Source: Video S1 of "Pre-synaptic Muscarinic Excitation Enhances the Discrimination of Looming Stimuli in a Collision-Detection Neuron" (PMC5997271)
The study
The authors fill one identified visual neuron, the lobula giant movement detector (LGMD), with a calcium dye in a dissected locust head with the eye intact. They show the eye simulated approaching objects and other patterns, and test how the neuron's inputs interact.

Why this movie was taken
It is part of the basic description of responses to a dark looming stimulus that expands symmetrically on a screen (size-to-speed ratio 120 ms). The LGMD was filled through an intracellular electrode with Oregon Green BAPTA (probably the 5N form), which brightens when calcium rises. Single panel, wide-field fluorescence, 16x objective, CCD camera at 5 frames per second; 2 s before the stimulus serve as baseline. The stimulus is not visible in the frames. Scale is probably about 0.9 µm per pixel; no clock or scale bar.

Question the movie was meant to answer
Does calcium in the LGMD's dendrites change during the visual stimulus, and if so when and where?

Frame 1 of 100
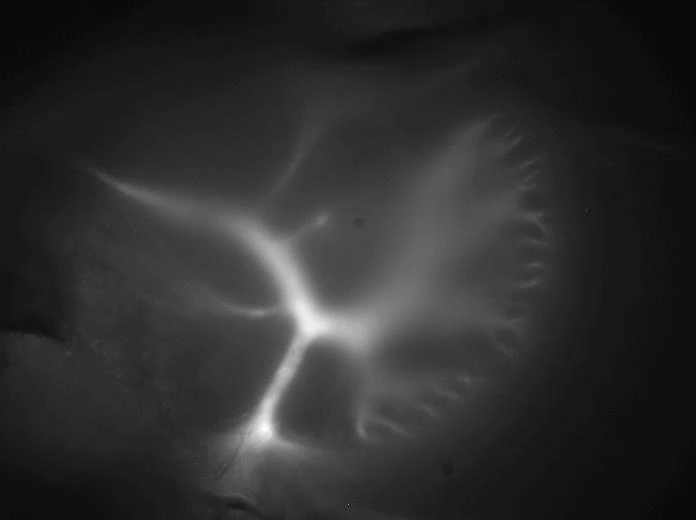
The LGMD integrates looming motion across nearly a whole eye, and here it appears to be at rest, within the 2 s baseline. Its large fan, almost certainly dendritic field A in the lobula, spreads from a thick trunk into fine terminal branches along a curved rim. The trunk meets a junction with other thick processes, probably including the axon toward the brain and a smaller dendritic field, though one view cannot assign each.

From other work, field A receives cholinergic excitation laid out retinotopically, so neighbouring facets drive neighbouring dendrites. Nicotinic receptors there are thought to admit calcium, while fields B and C mainly receive feedforward inhibition. As an object approaches, firing typically rises, peaks and falls, and the LGMD's spikes drive the DCMD one-to-one, contributing to escape. The expanding dark disc should recruit progressively more inputs; the dye asks where and when calcium follows.

The trunk and junction outshine the fan, but this probably reflects thicker, dye-rich, better-focused processes rather than higher calcium. If the dye is the low-affinity 5N form, it would barely report resting calcium. No dendritic sector stands out as active, though rest can only be confirmed against later frames. The glow at the end of the lower process may include leaked dye.

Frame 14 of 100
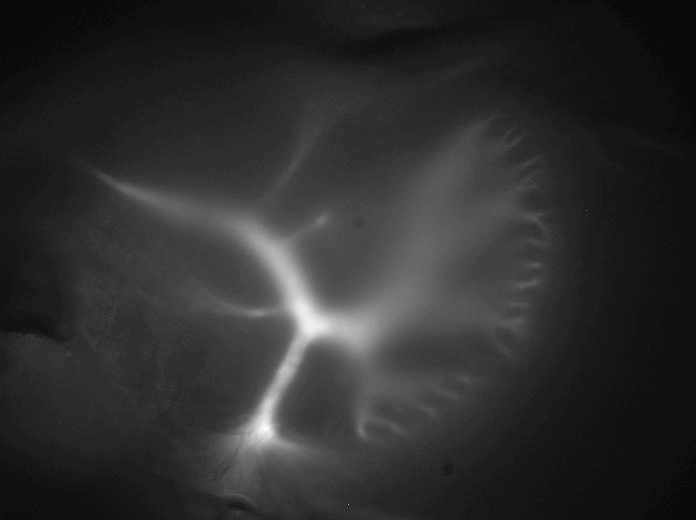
The LGMD has begun to respond within about 0.2 s of the end of the 2 s baseline, and almost only locally. A short stretch of field A's rim, the terminal branches between its middle and the gap above the lower fan, brightens step by step to about a quarter above rest by 0.6 s, including a branch that was barely visible at rest. The upper rim, the lower fan and the junction do not change.

A looming disc is still small then. Because field A is retinotopic, a small object should excite only a few neighbouring branches, and calcium entering near their synapses, probably through nicotinic receptors, would brighten those tips first. The sudden start suggests that the disc's appearance, rather than its growth, drove this first input.

A much fainter rise, 3-4%, starts together with it at the tapering end of the thick process that leaves the junction away from the fan, probably the neurite toward the spike initiation zone. A few spikes could cause it, but so far it is barely above fluctuation. A focus change is unlikely, because the fan hardly moved and neighbouring branches stayed level for the whole baseline.

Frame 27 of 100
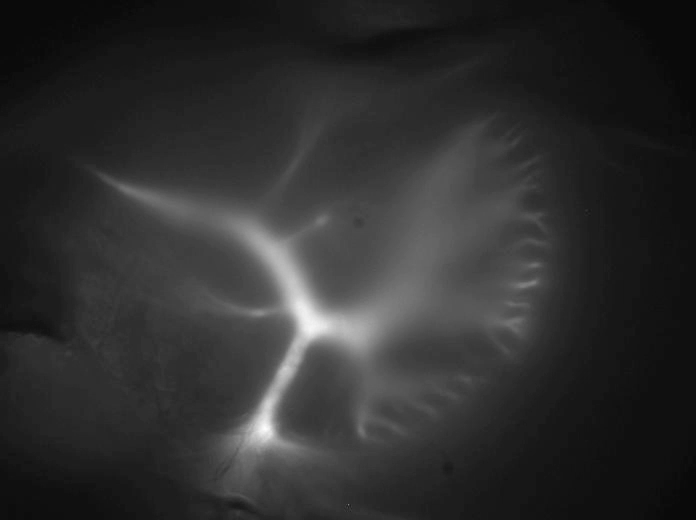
The LGMD's response has strengthened in two stages while staying local. The same few terminal branches of field A rise quickly for about another 0.6 s, almost pause for more than a second, then climb again to roughly 30-50% above rest. Two neighbouring tips lead in added light, the forked branches beside the gap nearly match them in proportion, and the active stretch of rim widens a little. The upper rim and lower fan stay at rest.

The pause fits an initial response to the disc's appearance that adapts. The renewed climb fits a disc whose edges are slowly reaching neighbouring facets, adding retinotopic input and calcium, probably through nicotinic receptors.

The tapering process leaving the junction away from the fan now also brightens clearly, by about 10% toward its far end and much less near the junction. That order makes spread of calcium from field A unlikely. In other work, low-threshold calcium channels and calcium-dependent potassium channels lie near the spike initiation zone and on the adjoining neurite (PMC5947989), so the cell is probably spiking and admitting calcium there. Unrecruited branches stay level, so a focus change would not explain either rise.

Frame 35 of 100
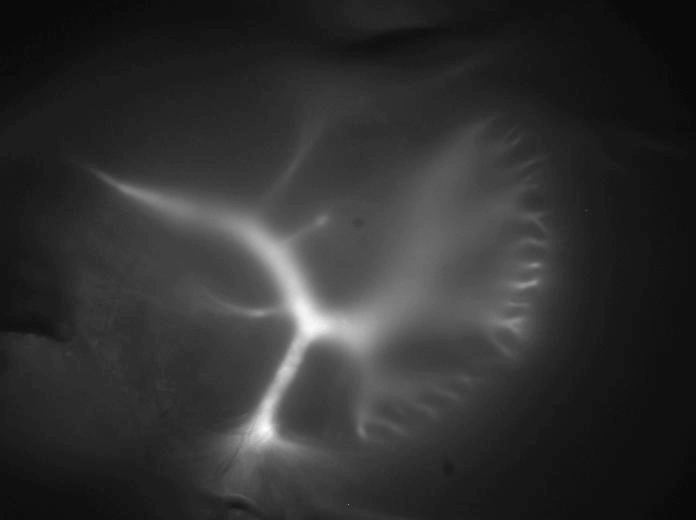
The LGMD's calcium signal keeps climbing at both ends of the cell over these 1.6 s. The mid-rim branches of field A rise from about 30-50% to 55-70% above rest, and the active patch widens: the forked branches beside the gap now equal the two leading tips, and the first branches toward the upper rim begin to gain. The lower fan shows no rise of its own.

A signal that grows steadily for seconds means calcium entry still exceeds removal by pumps and buffers. A looming disc would do this by creeping over new facets, adding inputs at its edges while those already driven stay active.

The tapering neurite that leaves the junction away from the fan brightens faster in proportion, from about 10% to over 25% near its far end, while the part next to the junction gains only a few per cent. This probably reports increasing spike traffic opening calcium channels near the spike initiation zone; slow depolarisation opening low-threshold channels could contribute. The field A signal itself still looks synaptic, because it stays confined to the patch.

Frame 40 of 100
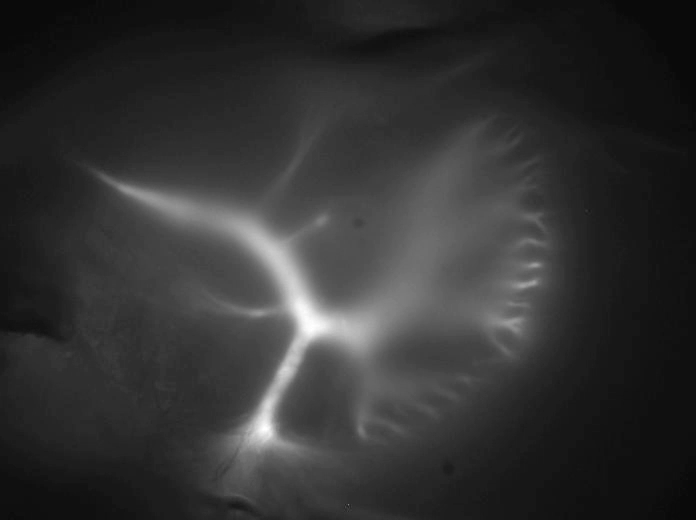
The LGMD's response is speeding up rather than holding. Over this second, to about 5.8 s after baseline, the mid-rim branches of field A climb to roughly 75-85% above rest, and the active patch widens by about a fifth. The edges gain most in proportion: the first forked branches toward the upper rim more than double their small rise, and those nearest the gap strengthen too. The central tips stand out from their surroundings only slightly more than before. The lower fan stays quiet apart from a few per cent that the unlabelled tissue shares, which is probably scattered light.

Stronger growth at the edges than at the centre is what retinotopic input from an expanding disc should give, with both edges moving onto new facets.

The outgoing neurite rises from just over a quarter to nearly half above rest in its outer part, and the increase is now creeping back toward the junction. Firing is probably increasing, with calcium entering near the spike initiation zone, where it could activate the potassium channels that adapt firing. The fan barely moves, so the preparation's small drift cannot account for these gains.

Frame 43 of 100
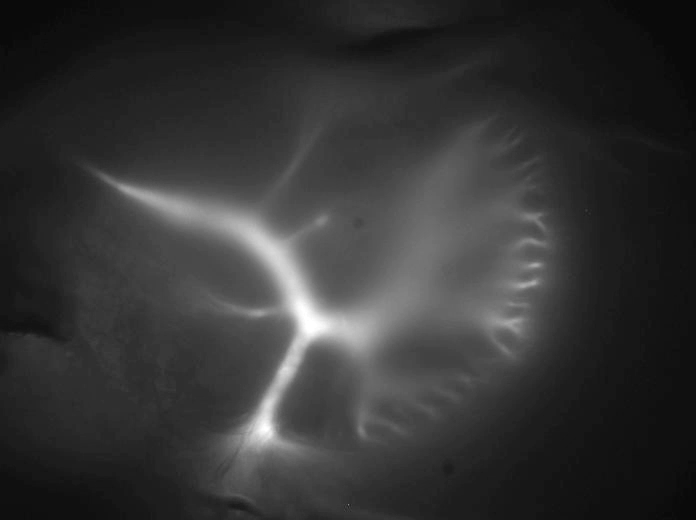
The LGMD is recruiting new inputs on both sides of its active patch. In these 0.6 s, to about 6.4 s after baseline, the forked branches just above the leading mid-rim tips double their rise, from about a quarter to a half above rest, and those beside the gap also strengthen. The leading tips themselves add about a tenth, part of which the surrounding tissue shares as scattered light. The lower fan still shows no clear rise of its own.

This fits a disc whose edges are moving outward and exciting neighbouring retinotopic dendrites in both directions. The upper side fills in more visibly, though branches across the gap may simply lie out of focus.

Calcium also continues to climb in the neurite leaving the junction away from the fan, to about 65% above rest in its outer part and 20% nearer the junction. The cell therefore combines two signals: one in field A that maps where input arrives, probably through nicotinic receptors, and one near the probable spike initiation zone that likely follows output spikes and depolarisation. The junction itself is too near saturation to show how the two meet.

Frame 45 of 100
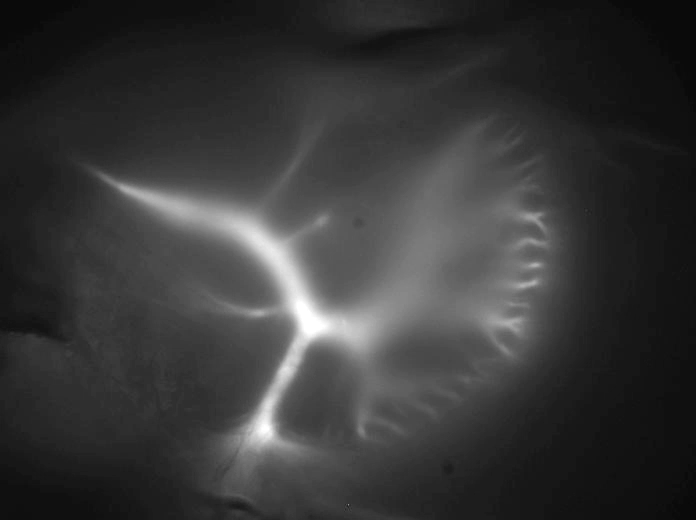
The LGMD's active patch is widening fast. In 0.4 s, to about 6.8 s after baseline, the forked branches above the leading mid-rim tips rise from about a half to nearly 80% above rest, and the next ones toward the upper rim begin to brighten. The forked branches beside the gap gain as well. The two leading tips no longer stand out further from their surroundings, so the growth is now at the edges of the patch. The lower fan rises only as much as nearby unlabelled tissue, which suggests scattered light.

This is the pattern expected as a looming disc accelerates and its edges reach new facets sooner and sooner.

The outgoing neurite also keeps rising, to nearly 80% above rest in its outer part and about 30% close to the junction. Earlier LGMD work placed low-threshold calcium channels and calcium-dependent potassium channels at the spike initiation zone and along part of this neurite (PMC5947989), so faster firing probably drives this entry. Calcium accumulating there could already be restraining the spike rate. The junction is too near saturation to add to this reading.

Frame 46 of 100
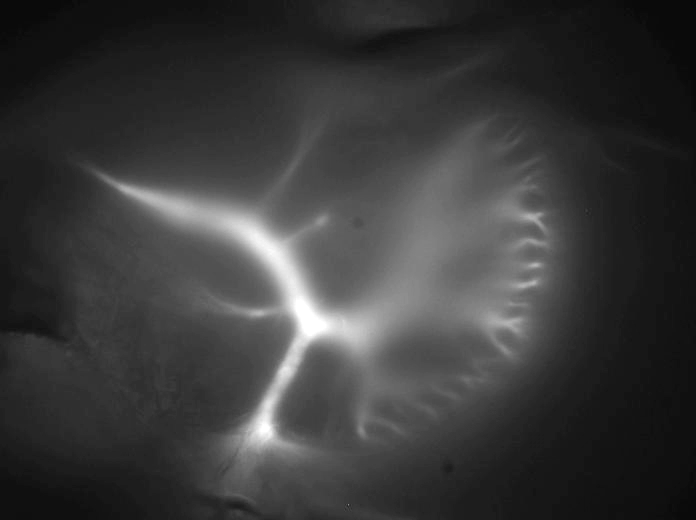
The LGMD has entered the fast phase of its response: in a single 0.2 s frame, about 7.0 s after baseline, the active stretch of rim lengthens by about a sixth. The forked branches toward the upper rim gain most, and the first branches of the lower fan, across the gap, begin to brighten beyond the general glow. The two leading tips add little of their own.

This acceleration continues the widening already under way and fits the late expansion of a looming disc, whose edges sweep across many facets almost together and recruit retinotopic inputs in both directions.

The inner part of field A brightens too, but much of it no more than the unlabelled tissue beside it, so that glow is mostly scattered or out-of-focus light from the active rim. The inner part behind the gap branches rises more than that and probably carries some calcium.

The neurite leaving the junction away from the fan is close to doubling its brightness over much of its length, and the rise is moving back toward the junction. This probably accompanies rapid firing, though it cannot show individual spikes.

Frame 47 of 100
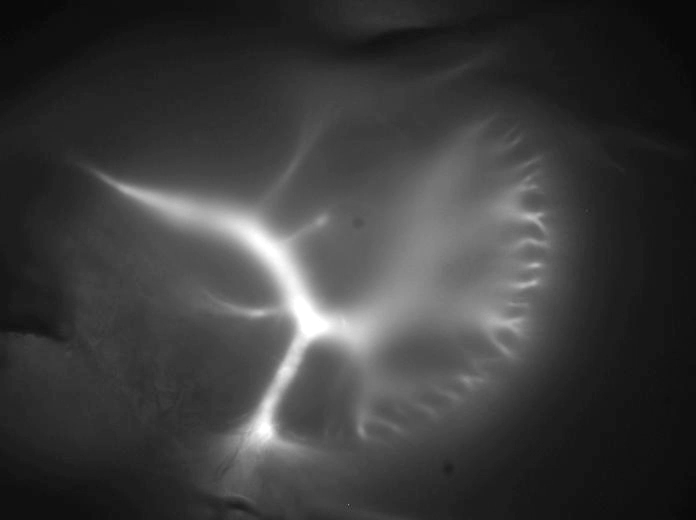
The LGMD's calcium rise sweeps outward along field A's rim, lengthening the active stretch by nearly a quarter in 0.2 s. About 7.2 s after baseline, the clearest gains lie on either side of the original patch: the lower fan's first branches across the gap brighten most, with weaker gains toward its base, and the forked branches of the upper rim strengthen. The two leading mid-rim tips hardly change.

This order fits retinotopic recruitment by a looming disc in its fast late expansion, with opposite edges moving onto new facets and exciting dendrites in both directions. The early tips may have levelled off because those edges have passed, or because adapting input balances removal. Lateral inhibition between neighbouring input fibres, proposed from their wiring (PMC5075876), could also hold them down.

In the outer neurite away from the fan, calcium gains only a little more, to nearly double its resting brightness, while the part near the junction still climbs. Spike-related entry is therefore probably slowing just as the dendritic sweep reaches the flanks. Spikes invading the fan would not readily favour those flanks.

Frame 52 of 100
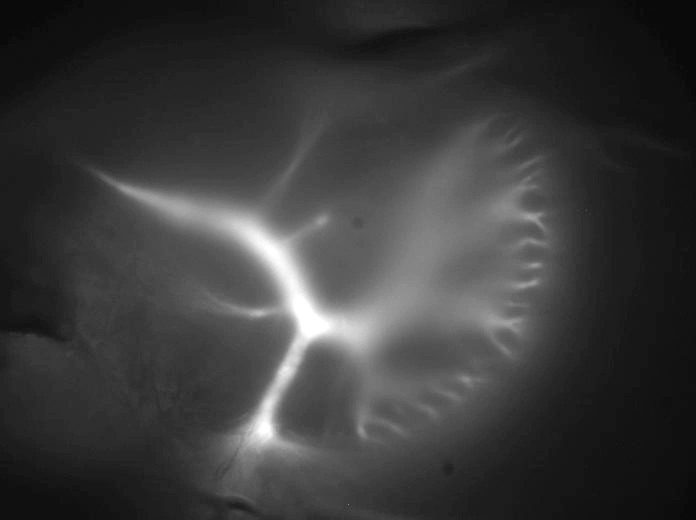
The LGMD's calcium signal peaks within 0.2 s of the start of this interval and is already falling by its end, about 8.2 s after baseline. The outermost branches, at the top of the rim and toward the lower fan's base, make their last gain at about 7.4 s. The mid-rim tips, which had roughly doubled their brightness, turn down at once and lose about a quarter of their rise in the rest of the interval; the lower fan falls more slowly.

The last gains at both ends of the rim fit the disc's edges reaching the limits of its growth. Motion-driven excitation should then stop, and in other work feedforward inhibition helps end LGMD firing. Pumps, exchangers and buffers would start to lower calcium straight away.

The neurite away from the fan also turns over: its outer part drops from nearly double its resting brightness to about 70% above rest, while the thicker part near the junction stays almost level. Entry near the probable spike initiation zone has therefore fallen, as expected if firing has collapsed, with slower clearance or inward diffusion keeping the thick part bright.

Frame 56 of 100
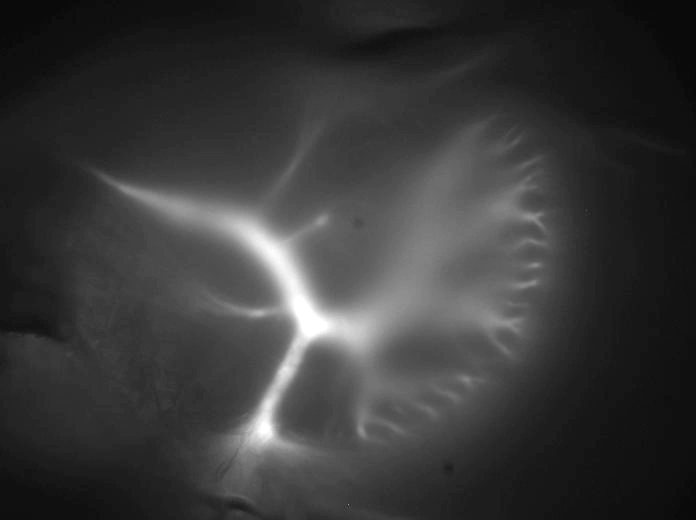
The LGMD is recovering quickly. Over these 0.8 s, to about 9.0 s after baseline, the mid-rim tips of field A fall from about 80% to 65% above rest, and the forked branches beside the gap and on the upper rim fall with them. The lower fan, which rose least and last, dims more slowly. All stay distinct, and no new branch lights up.

A shared fall without a retreating front fits input that has stopped nearly everywhere at once, as when a looming disc reaches full size, leaving pumps, exchangers and buffers to clear calcium locally. If the dye is the low-affinity 5N form, dye binding should delay this little, so a time course of seconds probably reflects clearance or some lingering input.

The outer neurite loses calcium at a similar pace, and its thin far end faster still, while the thick part next to the junction barely changes. A small process has more membrane for its volume and should clear sooner. The unlabelled tissue darkens too, mainly because less light scatters from the active cell. Bleaching is unlikely, since unstimulated branches held steady for seconds.

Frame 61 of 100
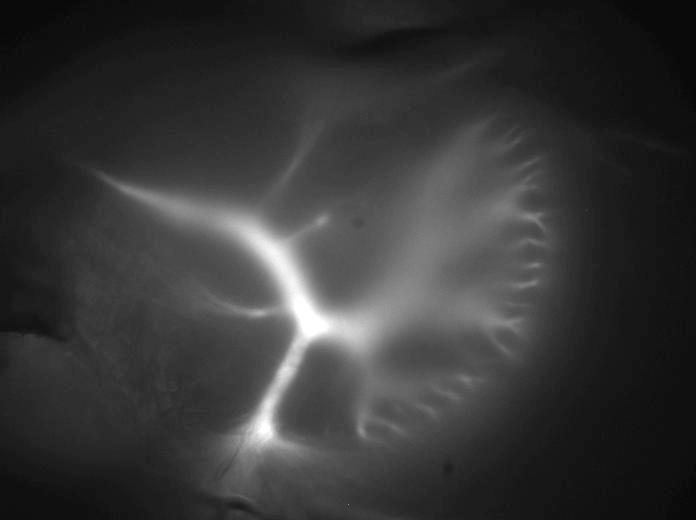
The LGMD keeps recovering, and over this second, to about 10.0 s after baseline, the calcium rise in field A's mid-rim drops below half its peak. The forked branches on both sides of the gap and the lower fan fade with it, without any branch dropping out. The two mid-rim tips remain among the clearest on the rim, partly because they are in sharp focus.

No new region brightens, so nothing suggests renewed input. A smooth decline with a half-time of about 2.5 s fits calcium entry that has largely stopped while pumps and exchangers clear what accumulated. Buffers releasing bound calcium, or weak continuing input from a stationary disc, could prolong it. The lower fan, driven only briefly, falls more slowly than the early tips, so longer drive did not leave a longer-lasting signal; scattered light may blur this comparison.

The outer neurite falls too, from over half to under half above rest, and its thin far end fastest. The thick part near the junction loses only a few per cent, as expected where volume is large relative to membrane. The junction is too close to saturation to judge.

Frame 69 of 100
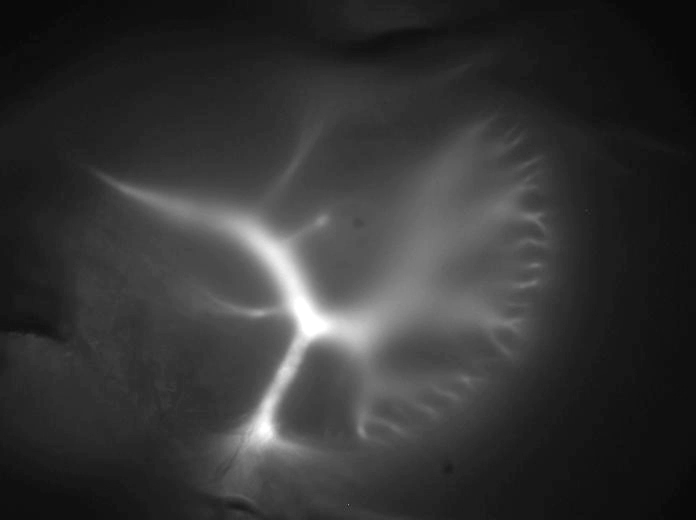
The LGMD continues its recovery with no new event: over 1.6 s, to about 11.6 s after baseline, the mid-rim tips of field A fall from about 50% to 40% above rest. The forked branches on both sides of the gap and the lower fan lose about a quarter of what remained, and the inner glow fades with them. Every branch recruited during the response can still be traced, and none brightens again.

The decline is slowing. Thin tips, with much membrane for their volume, should clear calcium quickly once entry stops, so their lingering signal suggests slow release from buffers or weak continuing input, in addition to the resting dye fluorescence that never disappears.

The outer neurite keeps falling alongside the dendrites, and its thin far end is already down to about a quarter of its peak rise, so spike-related entry has probably ended. The thick part near the junction now fades as well, but later. Part of the dimming of the inner fan and surroundings is simply less scattered light from the rim.

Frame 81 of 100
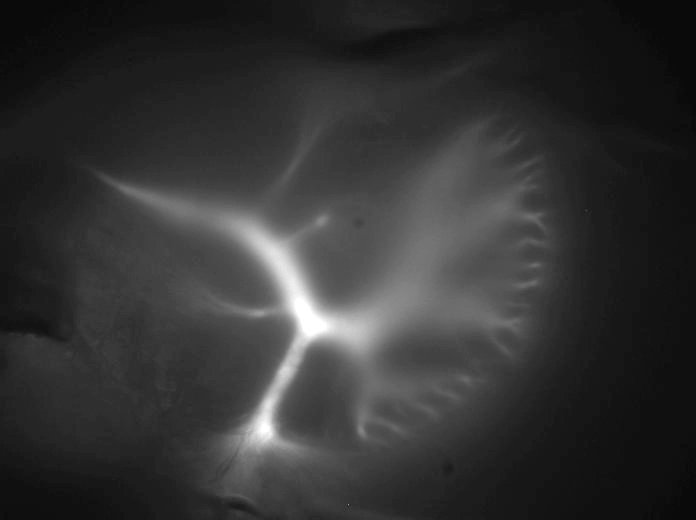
The LGMD is still recovering, ever more slowly: over 2.4 s, to about 14.0 s after baseline, the mid-rim tips of field A fall from about 40% to 30% above rest, and the lower fan from about a third to a quarter. They dim together, with no step and no sign of renewed input. The branches that joined during the late sweep remain traceable.

The quick first phase after the peak followed by this slow tail fits pumps and exchangers removing free calcium first, with buffers then releasing what they hold. Weak continuing input from a stationary disc is also possible. The cell is not yet at rest, because the tips still carry about a quarter of their peak rise.

The neurite away from the fan recovers along a gradient: its thin far end is nearest its resting level, while the thick part near the junction keeps more than half of its rise. Volume relative to membrane would explain that order. The fan stays in place, so movement does not explain the fading, and bleaching should add little because unstimulated branches held steady earlier.

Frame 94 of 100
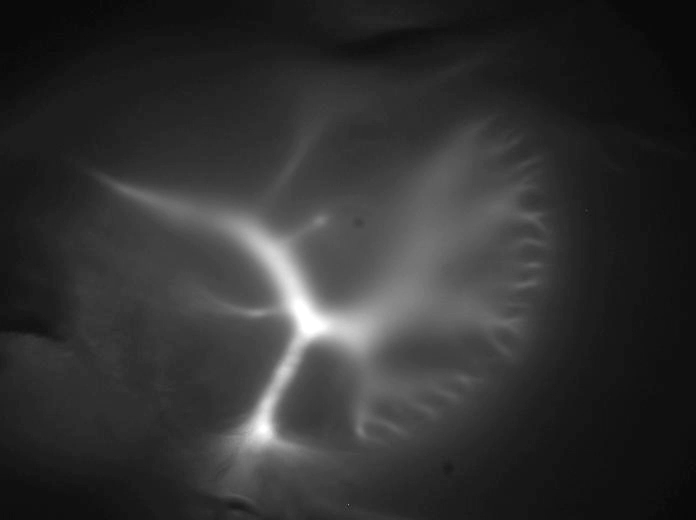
The LGMD nears rest but has not reached it. Over these 2.6 s, to about 16.6 s after baseline, the mid-rim tips of field A fall from about 30% to just over 20% above their starting level, and the lower fan from about 24% to 16%. There is no step, and no branch brightens again. Calcium entry from the stimulus has therefore probably stopped, with the last excess leaving slowly.

The thin far end of the neurite away from the fan is within about 5% of its starting level, so calcium related to firing has almost gone there, and the thicker part near the junction is still falling.

The process below the junction shifts slightly sideways in this interval while field A stays in place, so its dimming may be movement rather than calcium. The fan's residue is not explained that way. It could be calcium still held by buffers, or weak continuing input. Dye spreading outward is less likely, because unstimulated branches held a steady level during the baseline and for seconds after it.

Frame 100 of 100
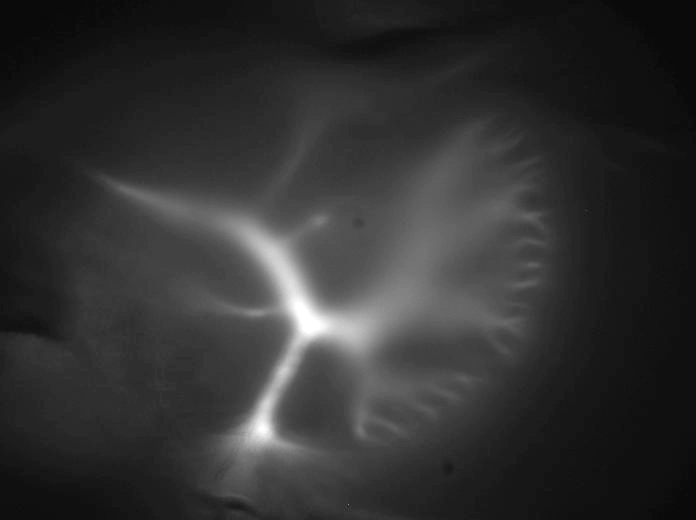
The LGMD changed little over these last 1.2 s, to about 17.8 s after baseline: field A's branches lose only another 1-3 percentage points, and none brightens again. The mid-rim tips end about 20% above their starting level, roughly a fifth of their peak rise, so recovery is incomplete. The thin far end of the neurite away from the fan is back within a few per cent of rest. The process below the junction shifts sideways again, so its dimming cannot be read as calcium.

Taken together, the movie shows calcium beginning in a few mid-rim branches of field A, growing and widening for seconds, then sweeping to both flanks before a decline that is fast at first and then slow. That order fits retinotopic excitation by a looming disc, with calcium probably entering near the active synapses. A second rise, strongest in the neurite away from the fan, runs alongside it and probably reflects firing and depolarisation near the spike initiation zone. The movie does not identify the channels or show spikes, and because the stimulus is not visible, the link to the disc's edges remains inferred.

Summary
The locust LGMD detects approaching objects by summing motion signals across almost the whole eye. Other work shows retinotopic excitation of dendritic field A and one DCMD spike for each LGMD spike (PMC5947989). All times here are after the 2 s baseline. Calcium rose first in a few mid-rim terminal branches of field A, at about 0.2 s, paused briefly, then grew and widened for seconds. The widening accelerated until 7.0-7.4 s, when the rise swept to both flanks and toward the lower fan's base. The mid-rim, by then about twice its resting brightness, peaked at 7.2 s, lost half its rise in about 2.5 s, and was still about 20% above rest at 17.8 s. A second rise ran alongside in the tapering neurite that leaves the junction away from the fan. It was strongest in the outer part, peaked at nearly double the resting brightness at 7.2 s, and then recovered. Field A calcium probably entered near active synapses, perhaps through nicotinic receptors. The neurite's calcium probably followed firing and depolarisation near the spike initiation zone.

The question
Yes, calcium in field A's dendrites changes, and the movie shows when and where clearly. Frames 1-11 show rest. Frame 14 shows the first local patch, frames 27-45 its growth and widening, frames 46-48 the fast spread to both flanks and the peak, and frames 49-100 the decline. If the disc started when the baseline ended and collision fell near the peak, a size-to-speed ratio of 120 ms gives about 2° at the start, 10° at frame 40 and 60° one frame before the end, which matches the slow then fast spread. In the paper's translating-square movie the signal moves one way along the rim instead. The disc is not visible here, so timing against its edges is inferred. The inner fan's glow is largely scattered light, and the junction is saturated.

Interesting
1. The outer neurite brightens as strongly as many dendrites and rises before the trunk nearer the fan, so calcium did not simply spread from field A. Earlier LGMD work placed low-threshold calcium and calcium-dependent potassium channels there (PMC5947989), so this signal may report firing and adapt it. I am sure of the rise, moderately sure of the cause. Simultaneous spike recording, and spikes evoked by current injection alone, would test it.

2. The first-responding tips stop standing out further from their surroundings from about frame 42, while the flanks keep growing. Depressing input, lateral inhibition among input fibres (PMC5075876), passing edges or dye saturation could cause this; scattered light makes it only moderately certain. Repeated local stimulation of the same facets would separate these.

3. Field A remains above rest at the end, although the neurite's far end has nearly recovered. Slow buffers or weak continuing input are likely causes. I am fairly sure of the difference, not the cause. Longer recordings, no-stimulus controls and a ratiometric dye would test it.

